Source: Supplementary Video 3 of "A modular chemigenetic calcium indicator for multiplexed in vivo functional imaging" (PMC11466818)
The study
The authors build WHaloCaMP, a calcium indicator made of a protein that binds a synthetic dye, and test it in cultured cells, brain slices, flies, mice and zebrafish larvae.

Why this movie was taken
It is part of the tests of imaging two cell types at once in a living animal. A 5-day-old zebrafish larva, paralysed with α-bungarotoxin and given no drug to alter brain activity, is filmed in a single light-sheet plane of the hindbrain. Left panel (grey): WHaloCaMP1a with the far-red dye JF669, in neurons (elavl3 promoter). Right panel (grey): the red calcium indicator jRGECO1b, in radial astrocytes (gfap promoter). Both get brighter when calcium rises; raw fluorescence is shown. Small inset, bottom right: overlay, WHaloCaMP1a669 magenta, jRGECO1b yellow. Recorded at 4 Hz; printed clock in min:s, 00:00 to 06:13. No scale bar; the recorded field is stated as about 354 µm across.

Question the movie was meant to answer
Does calcium change in neurons and in radial astrocytes without external stimulation, and if so, where and when in each channel?

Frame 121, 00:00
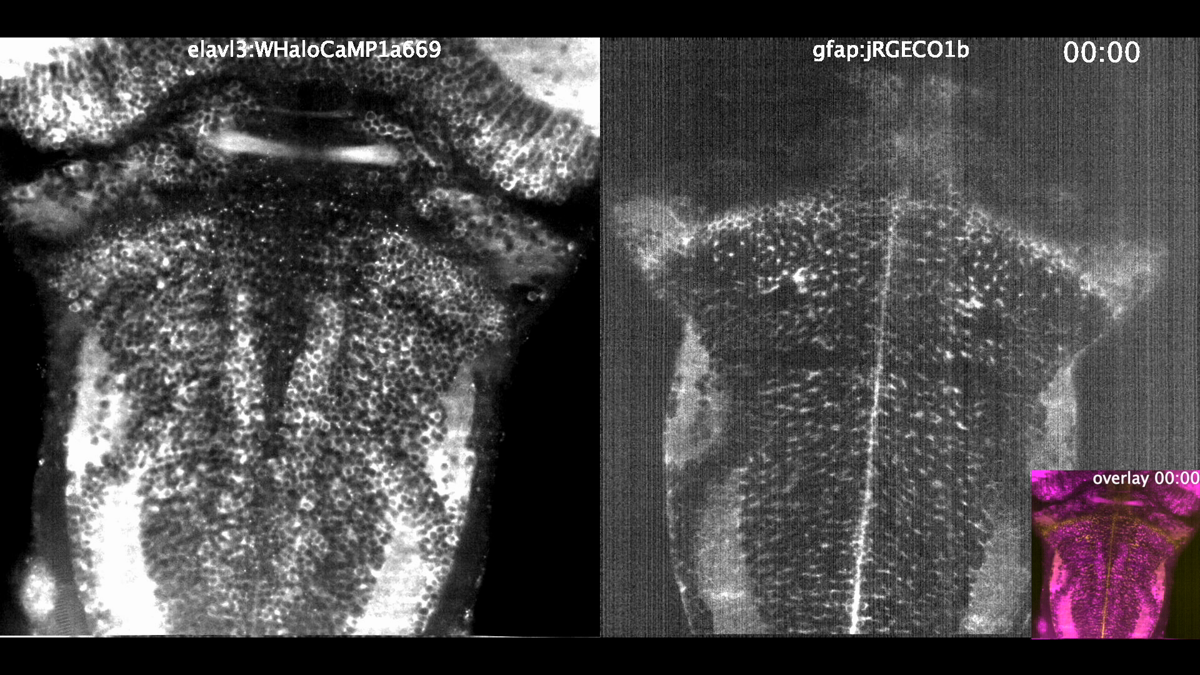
Two interlocking cell populations share this hindbrain. Neurons carry fast signals: spikes open voltage-gated calcium channels, so calcium rises within milliseconds and decays over about a second or longer as read by a sensor. Radial astrocytes span the tissue from the midline to the outer surface, sending fine branches among synapses. In other larval zebrafish work, noradrenaline drives their calcium through receptor-triggered release from internal stores, giving slower rises lasting many seconds, notably when swimming attempts fail. Paralysis removes movement but leaves the brain free to generate motor commands, so this recording asks what each population does unprompted.

WHaloCaMP1a669 outlines packed neuronal somata as rings around dark nuclei, indicating mostly cytoplasmic sensor. The bright, soma-poor lateral zones are neuropil, where axons and dendrites crowd together; tectal neurons lie at the anterior corners. jRGECO1b marks a continuous midline seam, probably astrocyte somata and apical surfaces, and many short streaks that are radial processes cut by the light sheet. Its diffuse lateral signal fits fine astrocyte branches in the same neuropil.

The astrocyte signal is dim, with no widespread elevation, consistent with rest. Because raw brightness also reflects expression and dye loading, brighter cells cannot yet be called active; this frame is the baseline.

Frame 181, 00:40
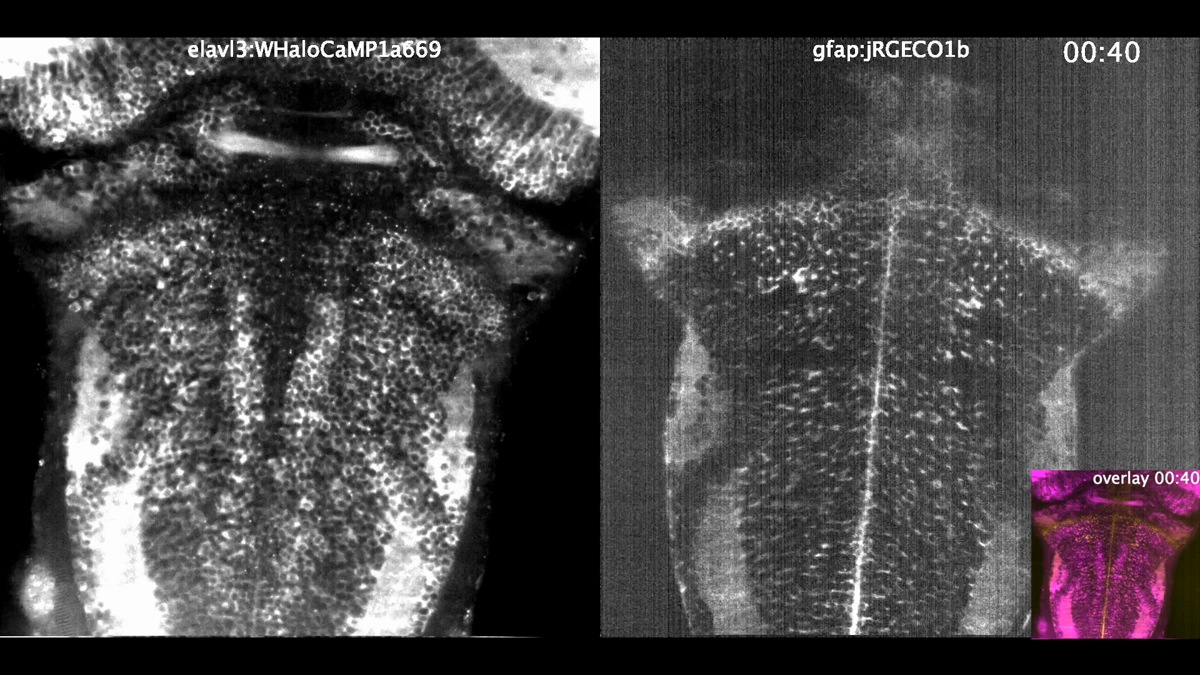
Both populations are active from the first seconds, and the neurons lead. In neurons, WHaloCaMP1a669 rises by about 5-6% in the lateral neuropil on both sides, stays high from about 00:04 to 00:11 and falls back by about 00:25. In the same zones the radial astrocytes follow: jRGECO1b climbs later, peaks around 00:13-00:16 at roughly 5-8% above its start, then sinks. A lag of several seconds is what astrocyte branches would show if synaptic activity or a neuromodulator such as noradrenaline drove them; neither was measured. The onset of the imaging light may have aroused the fish, which is a guess.

Neurons also fire in groups. One of the paired columns beside the midline peaks near 00:10, about 8% up, while its partner stays low, and a small caudal cluster on one side brightens at 00:21.

One radial astrocyte gives the clearest single-cell event: around 00:30 a soma on the caudal midline seam and its attached process brighten together for about 9 s, without recruiting neighbours. That fits calcium release within one cell. WHaloCaMP1a669 also fades gradually everywhere, probably by bleaching.

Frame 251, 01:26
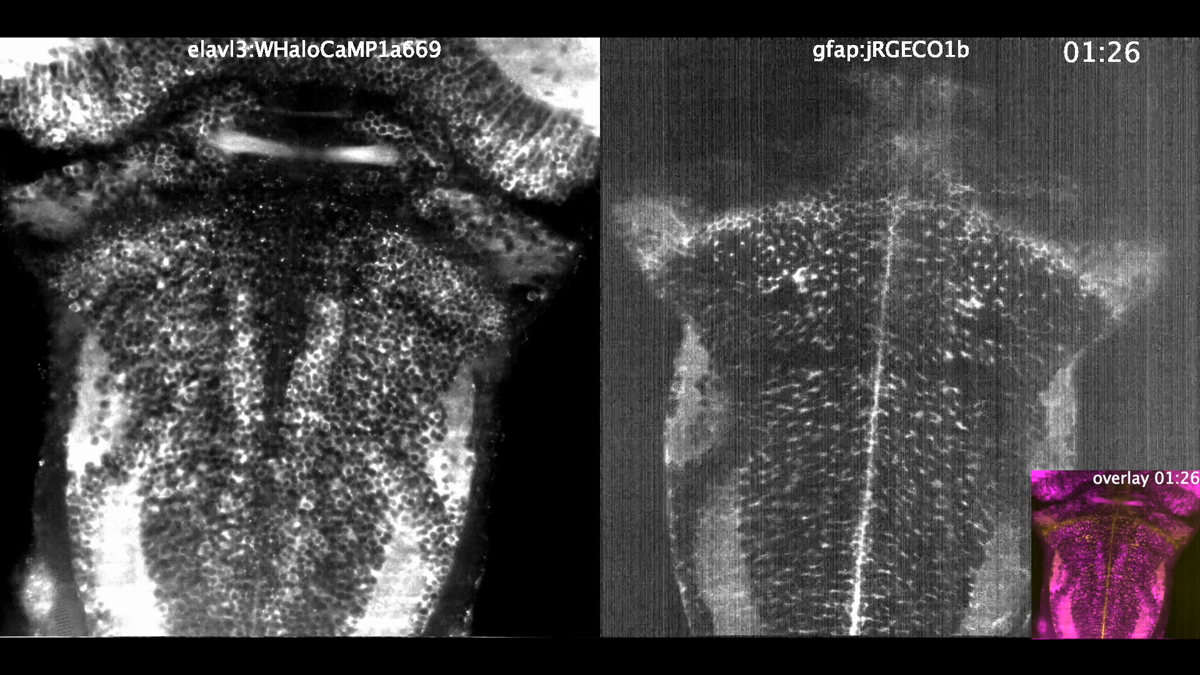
The radial astrocytes settle into sparse, local signalling. After the early rise, jRGECO1b in the lateral neuropil falls to its lowest level by about 01:00, so the shared drive has passed. Single caudal processes still brighten alone, for example beside the midline at 00:46, 01:10 and 01:14, some nearly doubling for 3-5 s and then fading. These changes far exceed the fluctuations outside the brain and appear one process at a time, so focal drift or uneven illumination is a poor explanation. They are probably local calcium events inside individual processes; store release and calcium entry cannot be told apart here.

Neurons are comparatively quiet as groups. A few neighbouring somata on one side brighten together at 01:02 by about 13% for about 4 s, probably a short burst, while neither paramedian column gives a strong transient. Beneath this, WHaloCaMP1a669 has faded by close to a tenth in the columns since the start. A steady, shared decline fits bleaching best, though falling tonic activity could add to it. No wave recruits the astrocyte network.

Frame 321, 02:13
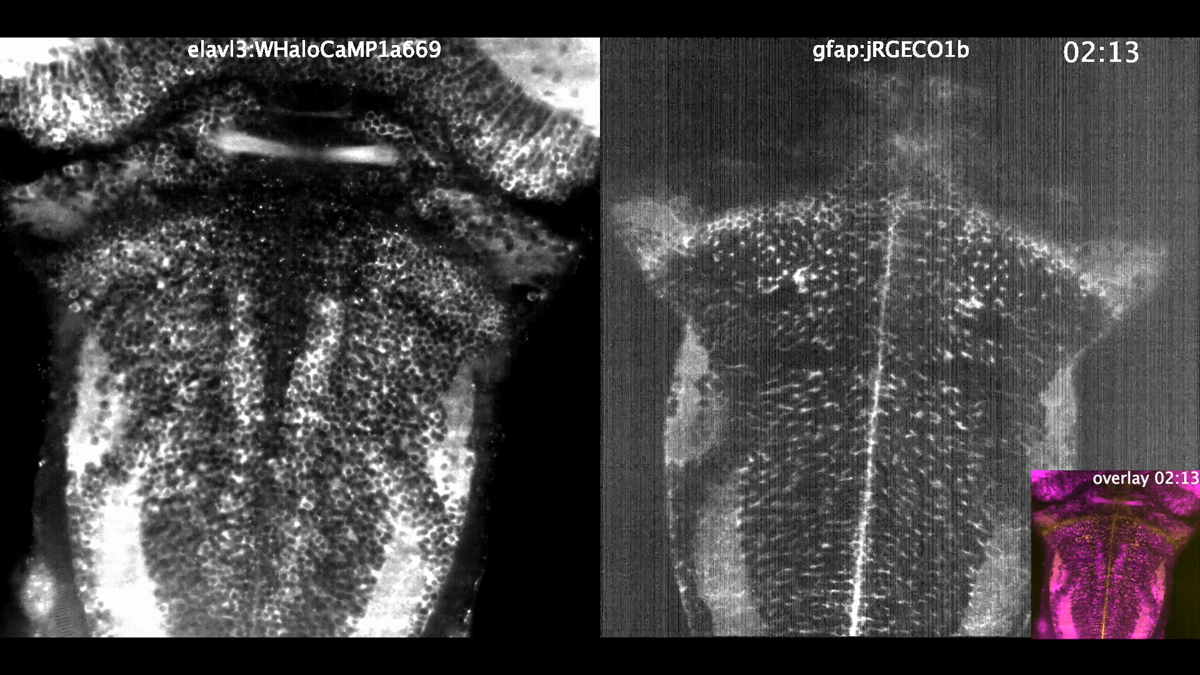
Neurons in the paired paramedian columns now fire in turn, one side at a time. The column active near 00:10 rises again at about 01:57, its partner follows at 02:02, and the first returns at 02:13. Each gains about 7-10% and fades within several seconds, and the two never peak together, as expected if the sides compete. Their place in the rostral hindbrain and their alternation suggest the turning circuit (ARTR, or hindbrain oscillator), which in other larval work alternates spontaneously, keeps doing so with the eyes fixed, and fires on the side of each fictive turn in paralysed fish [PMC4841782; PMC5608914]. That identity is probable, not proven here.

Two neurons at roughly mirrored positions on either side of the midline brighten together near 01:41 for about 16 s, so not all activity is one-sided.

Radial astrocytes keep signalling locally: neighbouring segments of a caudal process light at 01:42-01:44, and other single processes follow at 02:05 and 02:10, each for a few seconds. No astrocyte network event accompanies the columns, so their firing alone does not trigger one.

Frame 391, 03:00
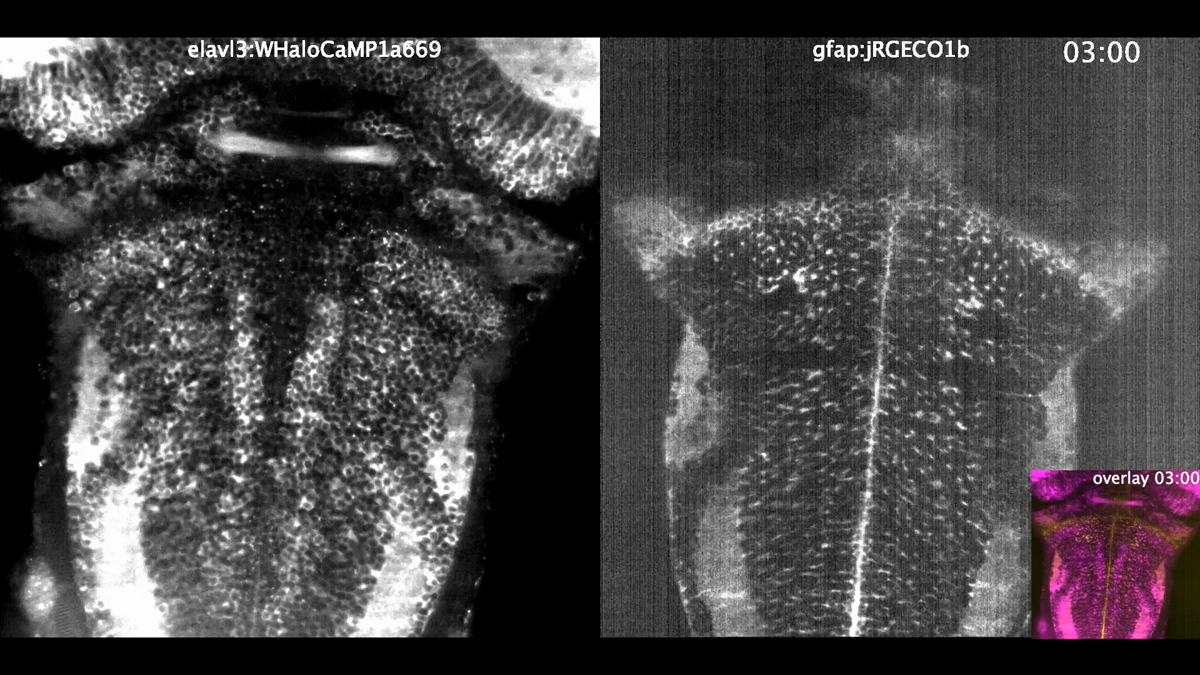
Neuronal activity moves between separate groups while the radial astrocytes signal cell by cell. The column that peaked at 02:13 decays within a few seconds. A patch of tectal neurons on one side brightens around 02:16, and at 02:54 about seven neurons in the rostrolateral hindbrain of one side rise together by 10-16% for 5-7 s. Such brief, grouped rises are what shared input or mutual excitation would produce; the neurons' identity is unknown.

In radial astrocytes, a soma-sized spot on the midline seam brightens at 02:33 for about 7 s. At 02:45 a process beside the caudal midline more than doubles over a stretch of about 15 µm, then fades within a few seconds. Thin streaks cross the edge of the caudal lateral neuropil at 03:00. Cell bodies, processes and fine branches each therefore take part, but at different times and without recruiting neighbours in order. This favours local calcium release or entry in single cells over a travelling wave, and it needs no brain-wide noradrenergic surge.

WHaloCaMP1a669 continues its slow fade.

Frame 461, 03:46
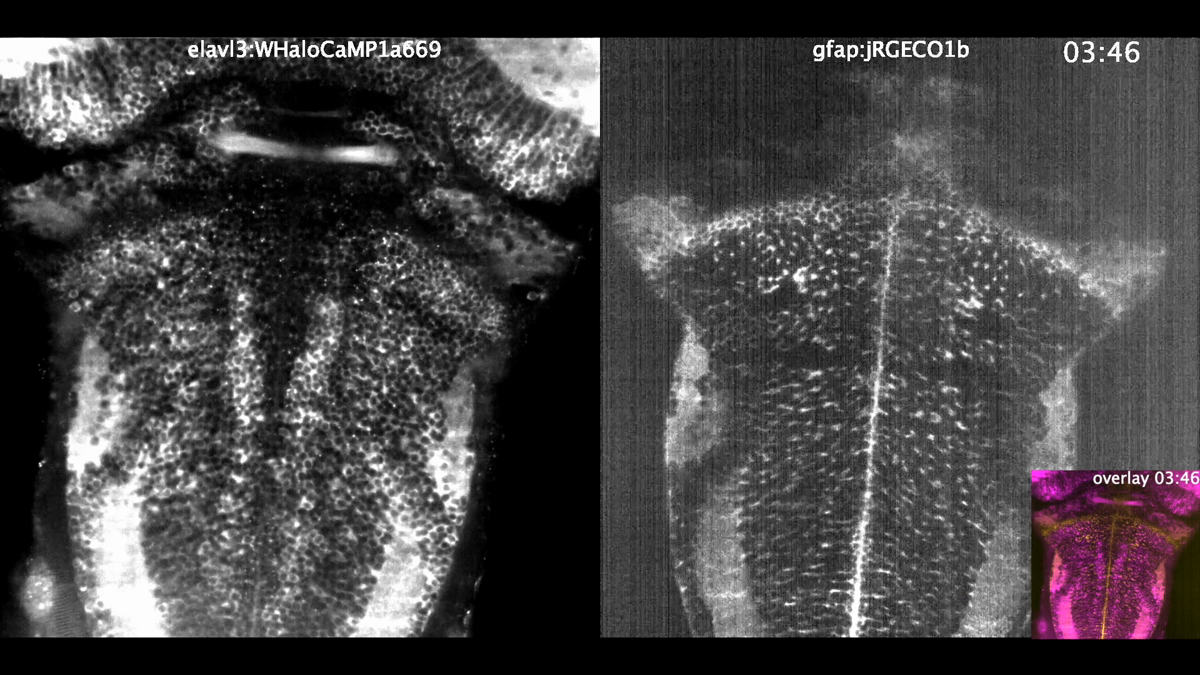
The radial astrocytes begin a slow rise in their fine branches while the neuronal columns switch sides again. From about 03:20, jRGECO1b climbs in the rostral lateral neuropil, reaching about 10% above its earlier level by 03:46 on one side and about 5% on the other. Space outside the brain does not rise, so this is probably calcium in branches among synapses, where local transmitter or noradrenaline could act. Single cells also signal: the streaks at the caudal neuropil last until about 03:16, caudal processes flash at 03:28-03:30, and a soma-sized spot on the seam lights for about 12 s around 03:37. The midline seam as a whole climbs very slowly. Because the neuronal pattern also changes gradually, slow focal drift may explain that part.

In neurons, the column that led at 01:57 leads again at 03:36 and its partner follows about 8 s later, at 03:44, each by 9-11%. The same order twice suggests that the end of one side's burst permits the other's, as mutual inhibition would allow, but two cases are few. Their firing is much shorter than the astrocyte rise and sits beside the midline, so no simple one-to-one drive is evident.

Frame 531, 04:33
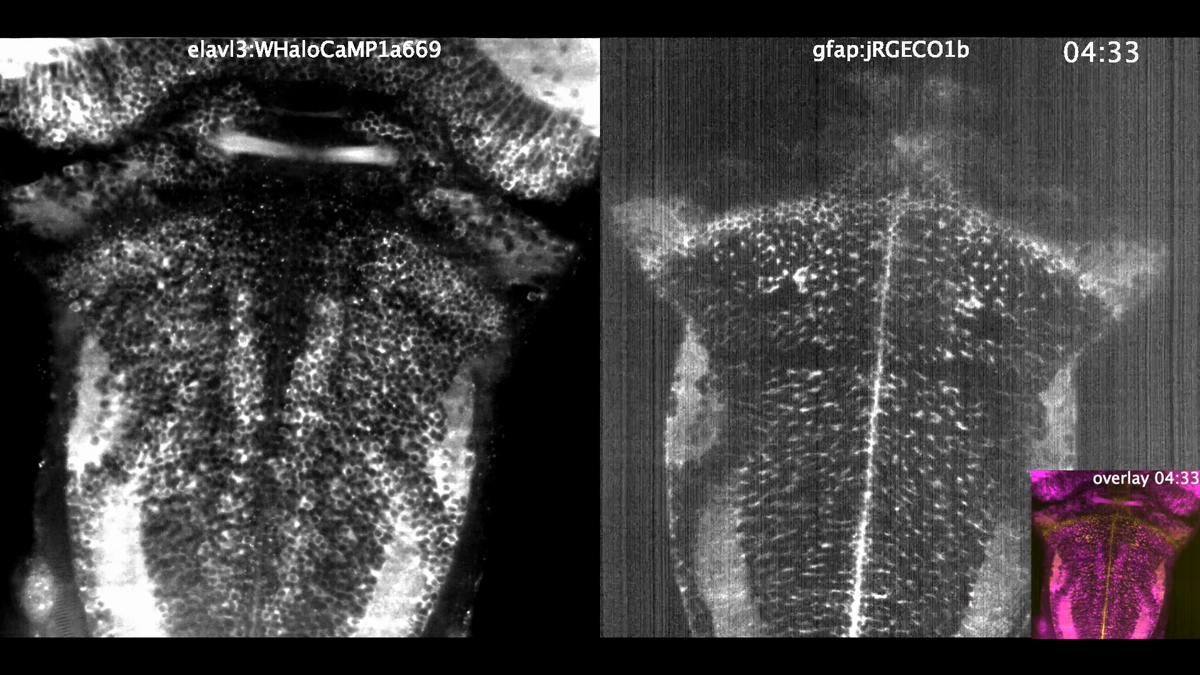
The radial astrocytes hold the calcium rise in their fine branches, then let it go. In the rostral lateral neuropil, jRGECO1b stays near its 03:46 level on one side until about 04:15 and drops by 04:25; the other side peaks at about 04:17 and falls soon after. A plateau of about half a minute on both sides fits slow, receptor-driven signalling better than a flicker. It remains modest and does not engulf the processes or seam together, so strong noradrenergic drive to the whole network is not evident.

Single processes are at their busiest. A process joined to the caudal seam, in the place that flared at 00:30, brightens at 04:04, and a neighbouring stretch more than doubles at 04:17. Recurrence at the same cell argues that some astrocytes are more excitable, or receive more local input, than their neighbours.

Neurons stay active as small groups. The mirrored pair seen at 01:41 rises again near 03:56, and the column first active at 00:10 fires alone at 04:14, about 8-10% up for several seconds. The neuronal neuropil shows no matching half-minute rise.

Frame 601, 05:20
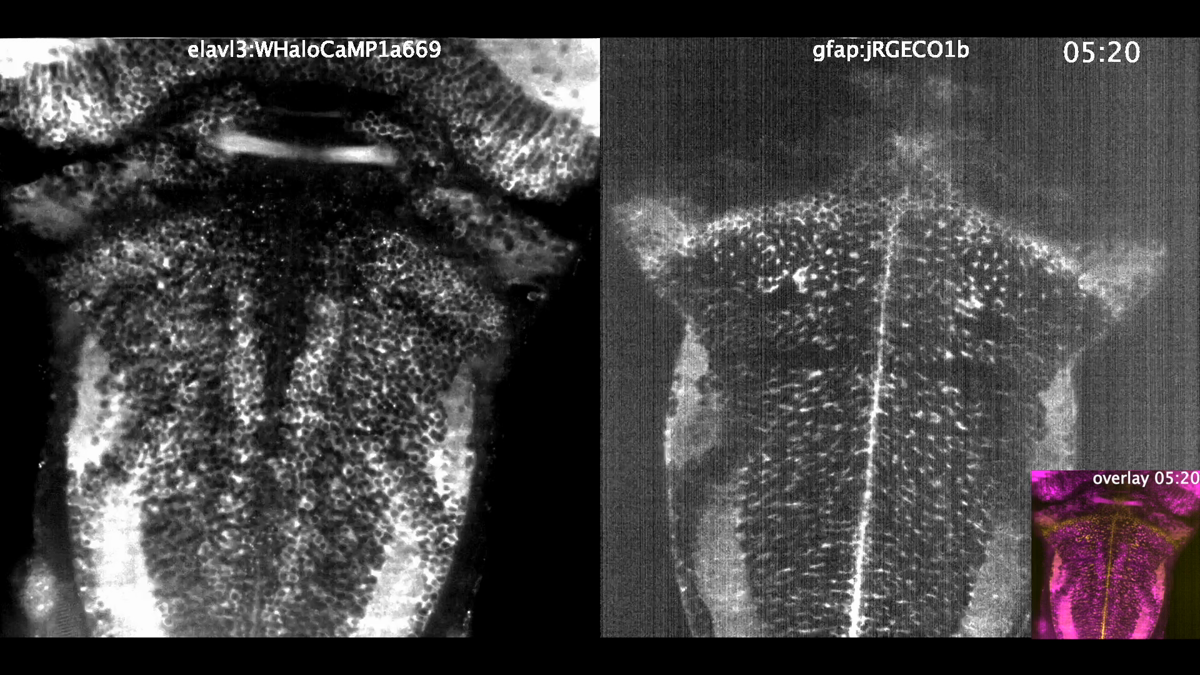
Individual radial astrocytes keep signalling on their own, now including clear cell bodies. At 04:52 one small round cell about 7 µm across, on the rostral hindbrain margin, fills with jRGECO1b signal for about 4 s while adjoining ring-shaped cells stay unchanged. From about 04:54 a long process running toward the caudal lateral neuropil lights along its length for about 11 s, and the process beside the seam that brightened at 04:04 does so again. Two soma-sized spots on the caudal seam rise at 05:04 for 7-8 s, and at 05:20 a more rostral seam spot and a nearby process brighten in the same moment. Neighbours do not follow in sequence. These are probably separate intracellular calcium events, with occasional shared timing, and no travelling wave.

Neurons in the first paramedian column fire once more at 05:05, about 9% up, with the partner quiet. This coincides with the two seam spots, but the column has fired at other times without them, so the match may be chance.

The seam and many processes continue their slow upward drift, for which rising resting calcium and a small focal shift both remain possible.

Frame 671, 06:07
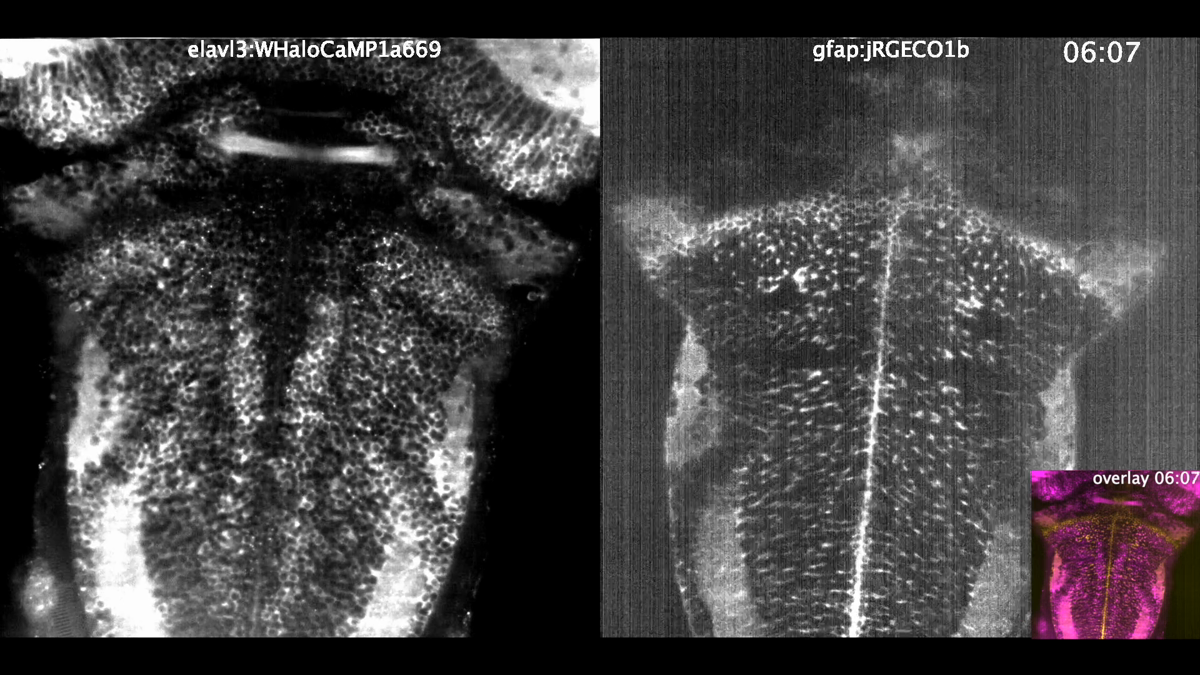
Local signalling continues in the radial astrocytes, and on the neuronal side activity shifts to the tectum. In jRGECO1b, a rostral process and a nearby seam spot fade within seconds of 05:20, a caudal process beside the midline more than doubles at 05:25, others flare at 05:56 and 06:05, and a thin process at the rostral neuropil edge brightens near 05:44. Most last a few seconds and stay within one cell. No rise engages the network.

In neurons, tectal somata and neighbouring neuropil on one side rise together around 05:25-05:35 and then decay, which the hindbrain does not share. The tectum normally handles vision, yet this fish saw no programmed stimulus, so the rise is probably ongoing internal activity or a response to the imaging light. The mirrored hindbrain pair fires again near 05:46, its third joint event. The paramedian columns give no strong transient here.

In other larval work, repeated failed swim attempts drive noradrenaline onto these astrocytes [PMC12265949]. This paralysed fish may have made too few attempts to trigger a large event, though motor output is not recorded.

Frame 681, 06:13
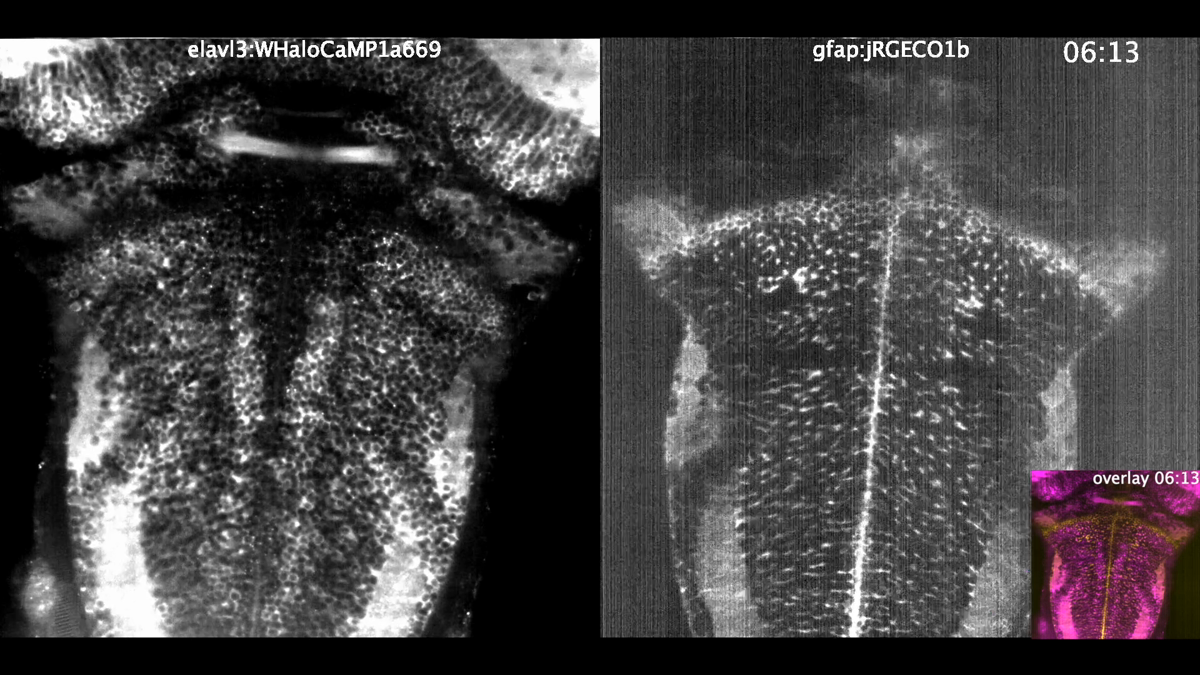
The recording ends with the same sparse signalling still running. In these six seconds a few caudal astrocyte processes brighten by about half in jRGECO1b, and a spot on the caudal seam is rising at 06:13. In neurons, tectal neuropil on one side rises slightly, and neither paramedian column fires.

Over the whole movie, neurons and radial astrocytes were both active without programmed stimulation, at different scales. Neurons produced brief group events, the clearest being the paired columns that fired one side at a time. Astrocytes produced mostly single-process or single-cell events of a few seconds, concentrated in the caudal hindbrain, and two slower rises in the lateral neuropil, early on and around 03:20-04:20. Only the early one followed a visible neuronal rise in the same place. No astrocyte event swept the whole network. Noradrenaline and motor output were not measured, so what triggered or failed to trigger these events stays open.

